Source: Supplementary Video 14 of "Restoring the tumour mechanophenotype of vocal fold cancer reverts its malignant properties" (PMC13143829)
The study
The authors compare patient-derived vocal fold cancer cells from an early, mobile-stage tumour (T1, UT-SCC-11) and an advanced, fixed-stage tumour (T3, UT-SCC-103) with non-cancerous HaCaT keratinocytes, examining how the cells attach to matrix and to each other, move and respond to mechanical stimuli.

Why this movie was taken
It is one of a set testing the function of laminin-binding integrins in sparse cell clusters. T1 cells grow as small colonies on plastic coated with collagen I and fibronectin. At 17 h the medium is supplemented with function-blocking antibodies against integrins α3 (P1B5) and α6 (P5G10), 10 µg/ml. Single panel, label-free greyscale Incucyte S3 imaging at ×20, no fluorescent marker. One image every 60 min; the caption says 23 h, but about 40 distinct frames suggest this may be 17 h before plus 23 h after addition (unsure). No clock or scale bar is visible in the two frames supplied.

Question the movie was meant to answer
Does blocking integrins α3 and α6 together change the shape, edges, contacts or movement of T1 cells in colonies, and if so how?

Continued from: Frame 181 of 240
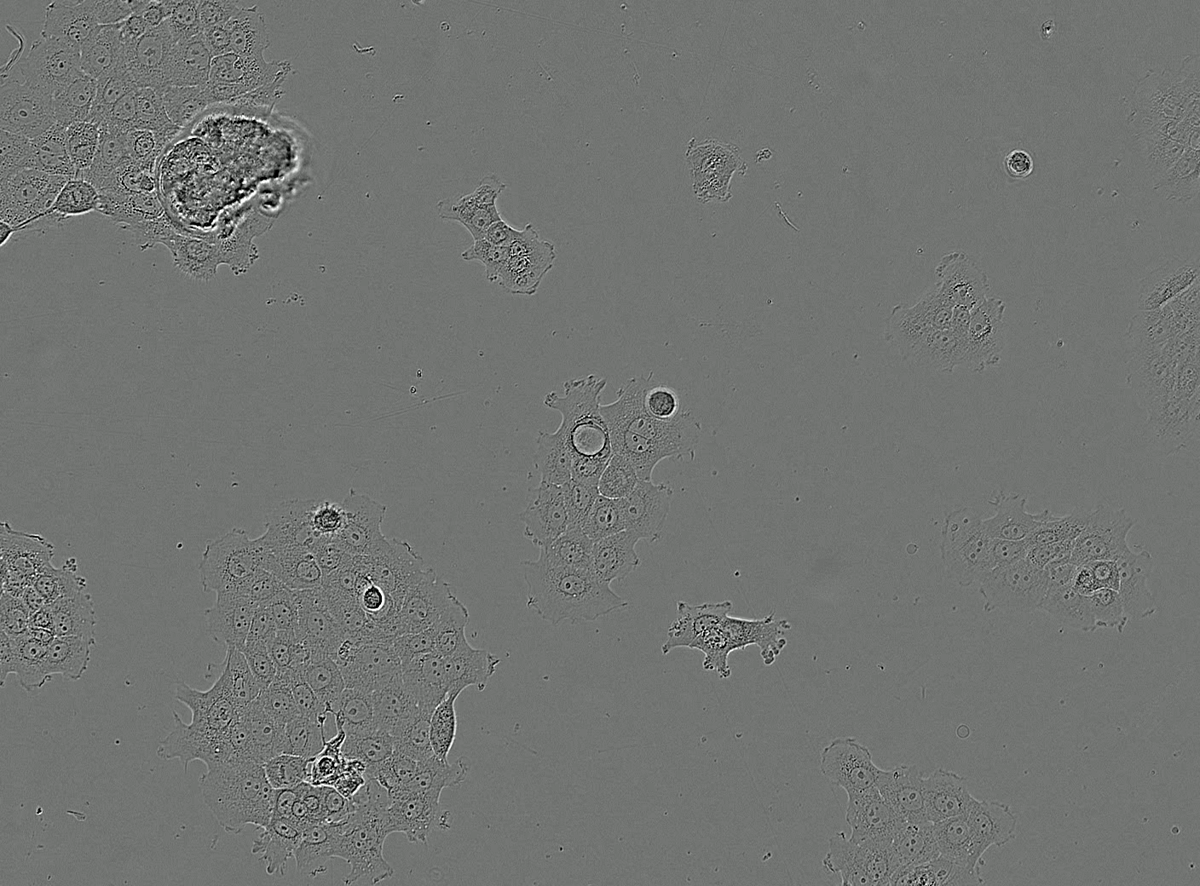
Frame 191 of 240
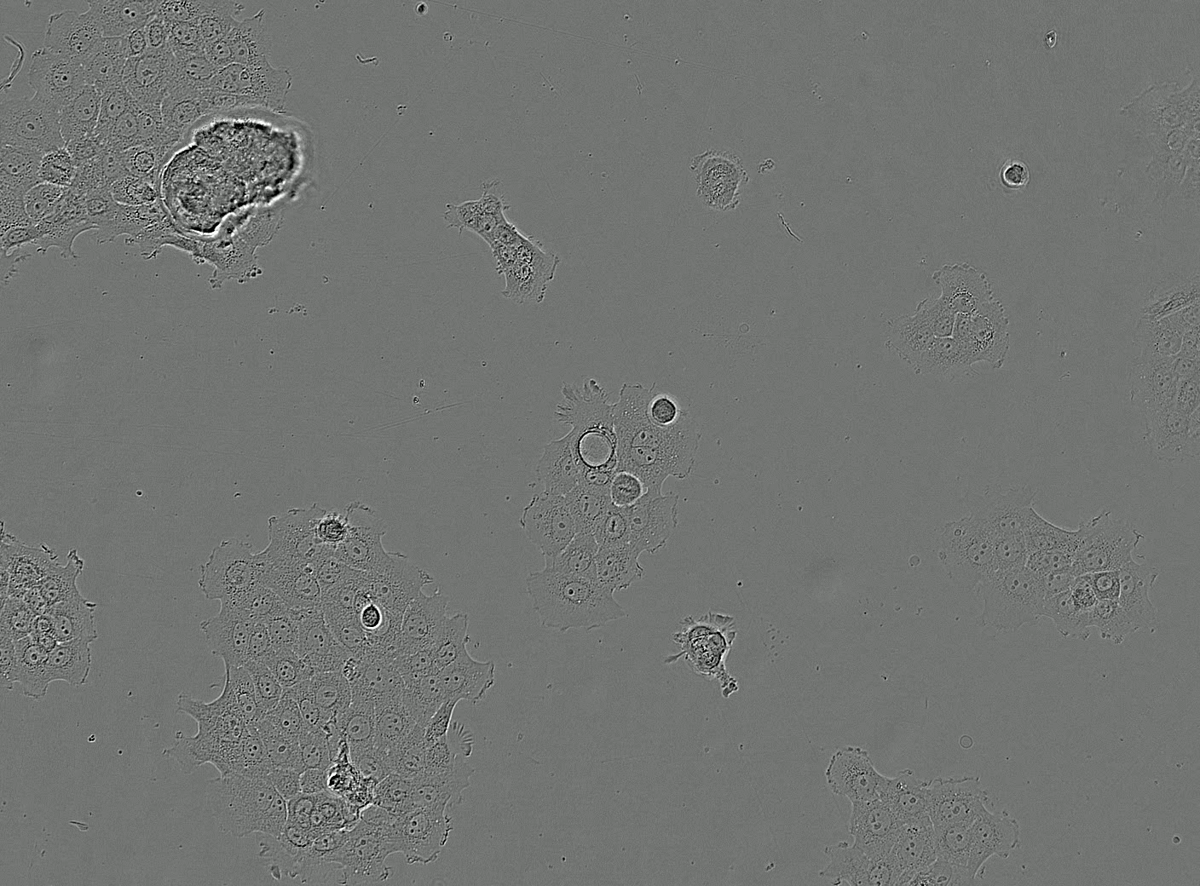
The T1 upper colony restores its contracted border within about an hour: the dense teardrop cell and its tether give way to flat cells joined along a scalloped margin. That contraction was therefore transient, and may have included mitotic rounding rather than lasting loss of α3/α6 anchorage. The spindle on the lower colony's flank flattens too. A small fan of fine radial lines stands just beyond its concave edge, either a thin new protrusion or retraction fibres left behind; still images do not tell which. Re-flattening itself shows that some substrate grip works, probably through collagen- and fibronectin-binding integrins.

Proliferation continues. A rounded cell in the central colony and one in the upper colony each show a dark central bar, probably a metaphase plate, while staying seated among neighbours.

The three-cell cluster goes the other way, collapsing into a dense, bubbled clump with short spikes. Having few neighbours may leave it less support, but this could equally be cell death. Concave arcs persist on the chain and sharpen on the right-hand colony's upper edge, consistent with tension between fewer anchors.

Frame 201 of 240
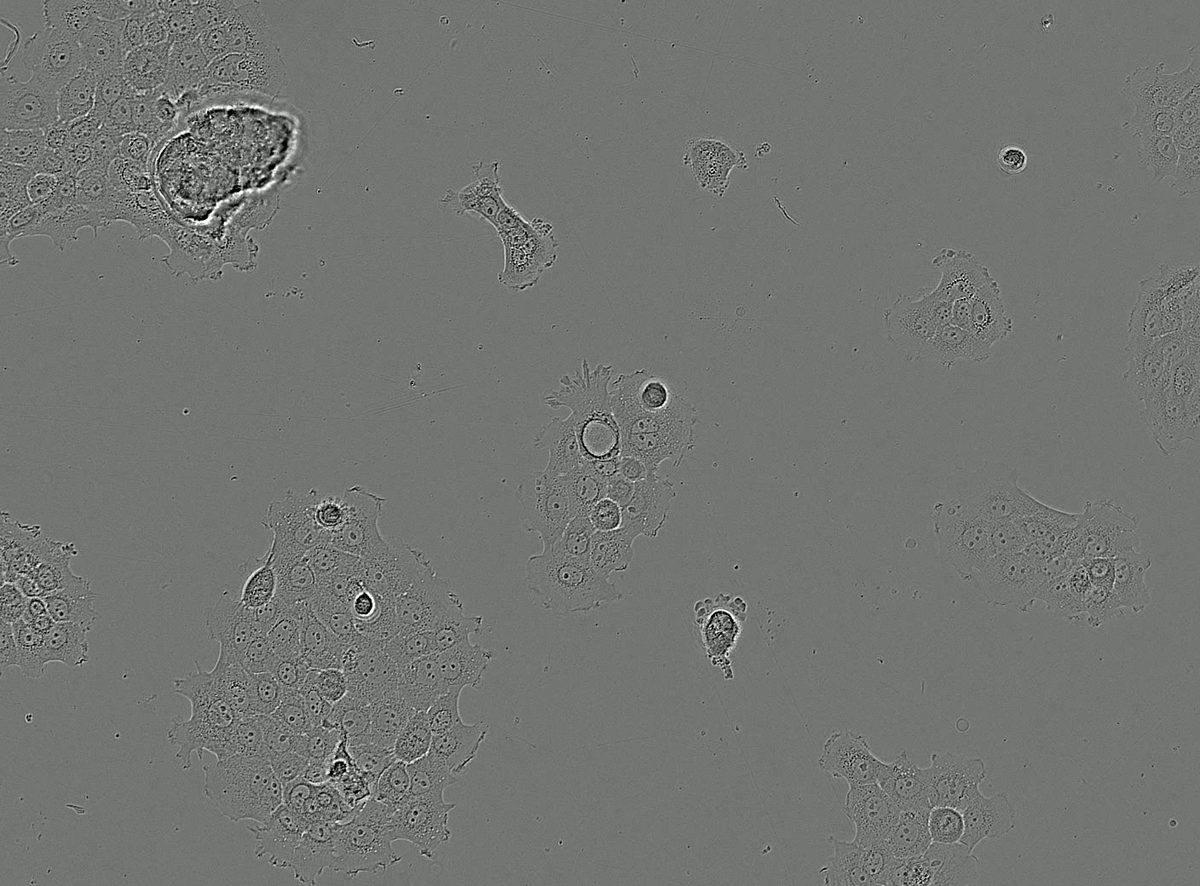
The T1 cells keep dividing while their free edges tighten between discrete anchors. In the central colony, two small adjoining cells replace the rounded cell with the dark bar, supporting the metaphase reading. The cell just below has rounded, as has one in the lower-right group, and both stay seated among neighbours, so division probably continues without loss of cell-cell contact.

The chain's inner flank becomes a smooth concave arc while its upper end pushes out two frayed arms and its lower end stays broad. The isolated cell to its right changes from round to angular. Probably actomyosin pulls unsupported membrane inward while collagen- and fibronectin-binding integrins hold the corners, as expected if α3/α6 grip is weak, though not proof of it. The central colony's upper cell lengthens its fingers, so protrusion remains active.

The three-cell cluster compacts further, losing spikes and gaining round blebs, which now favours death. A dense oval cell appears on the lower colony's flank; rounding or local contraction could explain it.

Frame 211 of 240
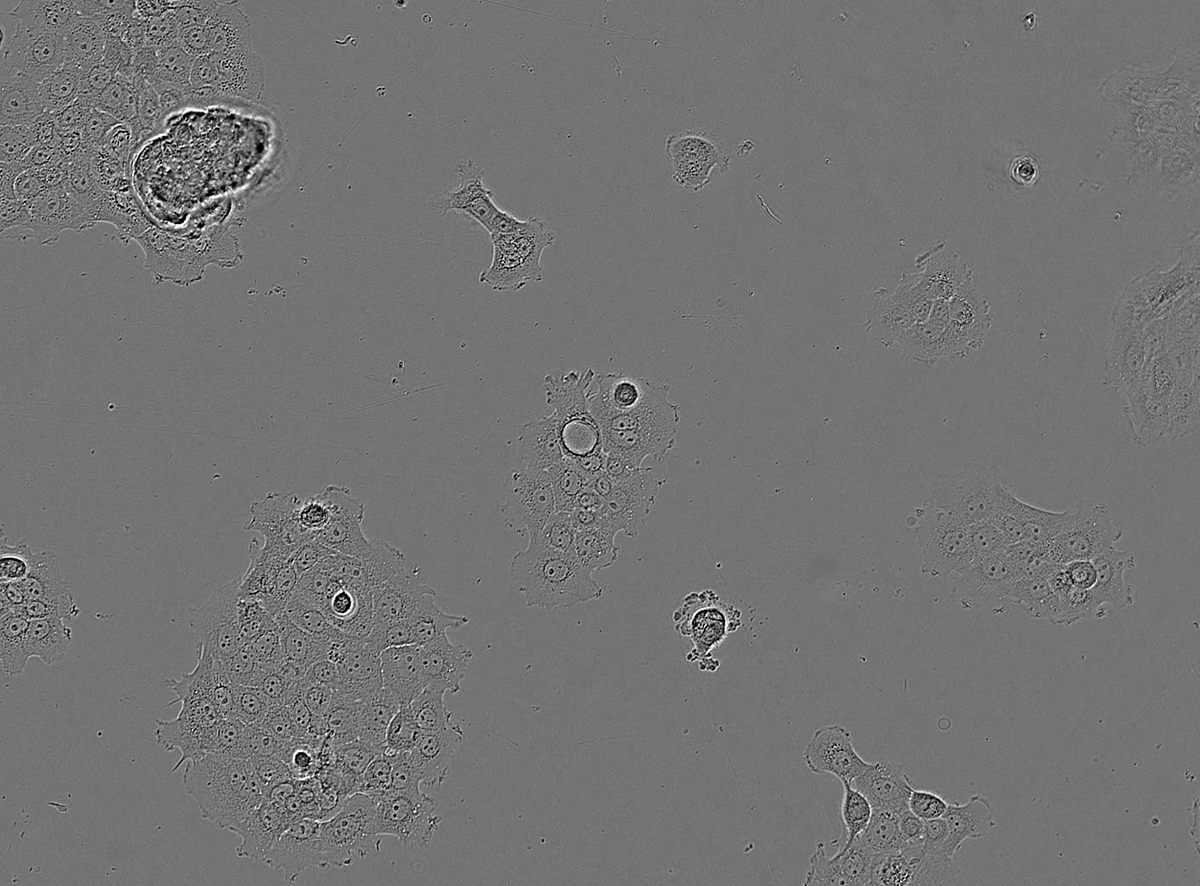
The T1 lower-right group tightens into a strand-like margin without coming apart. Its outer cell is held to the rest by a narrow bridge, with a dense spindle lining a concave edge below. The rounded cell is gone and a lens-shaped cell lies nearby, so division or contraction is possible. The chain becomes waisted, with concave arcs on both flanks, while its lower end spreads between pointed corners. Probably actomyosin tension shortens unsupported edges while the coating-binding integrins keep hold at the corners. That fits weakened α3/α6 grip, although baseline edges also contracted.

The central colony keeps dividing: small adjoining cells occupy the site of its rounded cell. Its fingered upper cell retracts much of its fan. The lower colony's dense oval cell gives way to flat cells, so that rounding was transient.

The former three-cell cluster is now a round core ringed by blebs, strengthening the death reading. Colony borders hold, although blur at the right edge hides detail there.

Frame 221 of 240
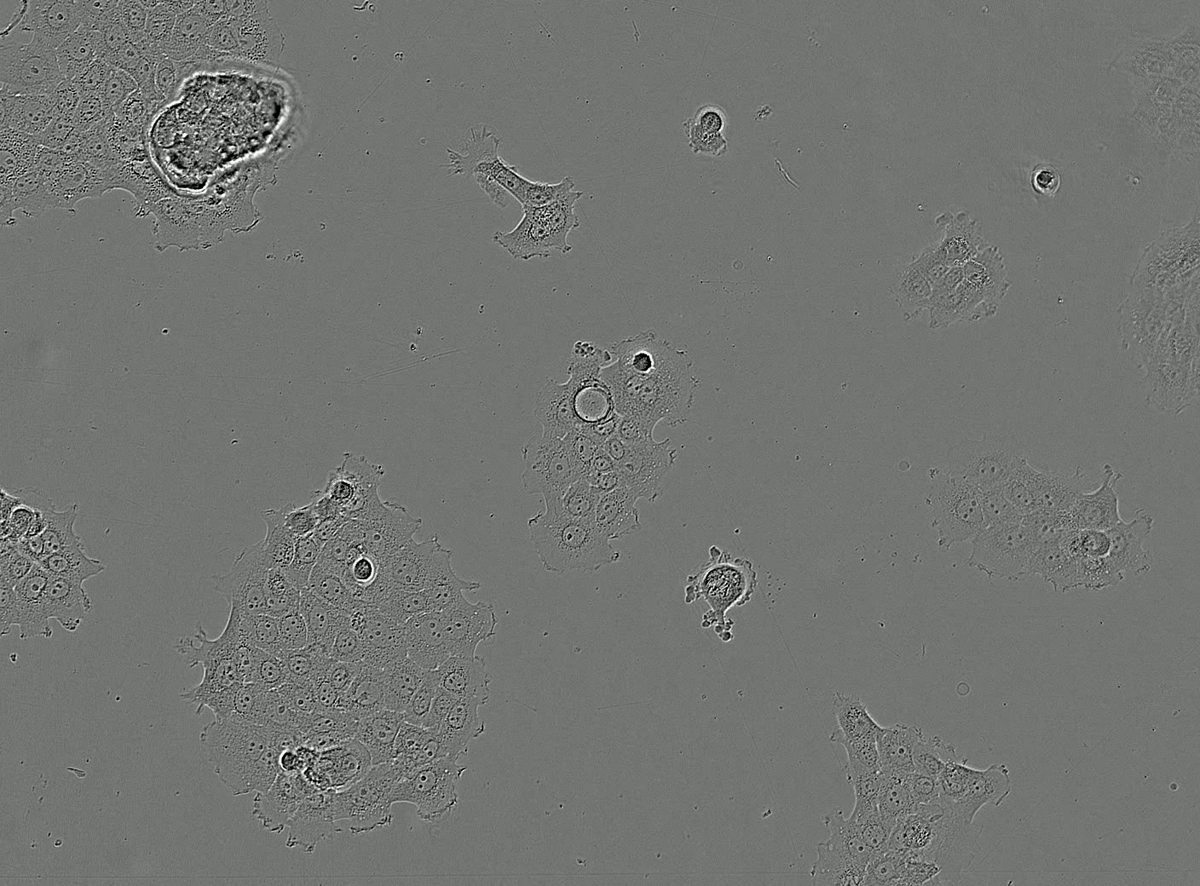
The T1 chain stretches and re-anchors. Its upper end, frayed before, opens into a thin fan with fine radial spikes and a side flap, while its middle narrows to a strap and the concave arc toward its spread lower end deepens. Actin protrusion clearly still works, and coating-binding integrins probably catch it while actomyosin tightens the unsupported flank.

The lower-right group relaxes: its narrow bridge, dense spindle and lens-shaped cell give way to flat, joined cells, so that tightening was transient, although some margins stay concave. Elsewhere cells lose spread area. The isolated cell right of the chain rounds into two adjoining bodies over a small foot, from division or partial detachment. The central colony's fingered cell loses its fan, leaving blebs at the tip, possibly early death.

A swollen, granular body appears beside the lower colony's old debris, probably another dying cell, while surrounding borders hold. Any α3/α6 effect still looks like edge reshaping rather than colony-wide detachment.

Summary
T1 cells live as cohesive sheets: cell-cell adhesion maintains polygonal borders, while free edges balance actin protrusion against actomyosin retraction on integrin anchors. The movie holds 23 hourly images, ten frames each, so the stated 17 h falls at frame 161.

Before antibody (frames 1–151), edges cycled independently between broad, thin lamellae, spikes and fingers. Cells rounded and re-spread, some after division, two units joined into a chain, and a few cells died. All of this is baseline.

At frame 161 the field shifts, debris and loosely held cells vanish, and cells are displaced far more than in any other step, so the response is fast or the interval was longer than an hour. From then to frame 221, thin lamellae are largely replaced by sharply bounded, scalloped margins with concave arcs between pointed corners. Larger colonies stayed attached and joined, continued dividing, and filled the gap left by one collapsing cell within an hour (frames 171–181). The chain was drawn to a narrow waist, and the three-cell cluster collapsed and probably died. Collagen- and fibronectin-binding integrins probably sustained the remaining attachment.

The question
Yes for shape, edges and movement, with limits on cause. Comparing frames 1, 61 and 151 with 161, 181 and 221, broad, thin lamellae shrink and margins become compact and scalloped, most clearly in the chain and central colony. Contacts mostly survive, without general detachment. Cells also move less: median hourly displacement fell by about half, from 6–11 to 4–6 image pixels, and stayed low for all six later steps. Non-cancerous cells given the same antibodies also draw into joined sheets with concave edges and slow by about half. T1 cells given anti-E-cadherin at the same time instead scatter and move more, so a medium change alone is an unlikely cause. This fits reduced grip on cell-made laminin, which keratinocytes hold through both α3β1 and α6β4 (PMC3341393), with tension borne by fewer anchors. No isotype control exists in this colony set, and single antibodies were not used in it, so α3 cannot be separated from α6.

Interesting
First, the three-cell cluster collapses and blebs (frames 181–221) while large colonies persist. Neighbours might protect cells with weakened anchorage, but with one cluster my confidence is low. Survival scored against colony size, with caspase dye and isotype control, would test this.

Second, a central-colony cell keeps a large, vacuole-like ring throughout, squeezed at frame 61 and round by 151, and the right-hand colony holds ring-within-ring cells, one a crescent cupping a round body (frames 21–41). These could be vacuoles, lumens or one cell inside another; entosis, with a crescent-shaped outer nucleus, is known in other carcinomas (PMC7563411). The structures are clear and their identity is not; membrane, LAMP1 and E-cadherin labelling with confocal stacks would distinguish these.

Third, the aggregate beside the upper colony changes from a ragged, lobed mass to a smooth, sharply outlined body by frame 221, still joined to the sheet. Cell-cell cohesion may be compacting it, perhaps helped by weaker laminin grip; confidence is moderate for the shape, low for the cause, because focus also affects its outline. Confocal imaging of aggregates with isotype, α3/α6 or E-cadherin blockade would test it.

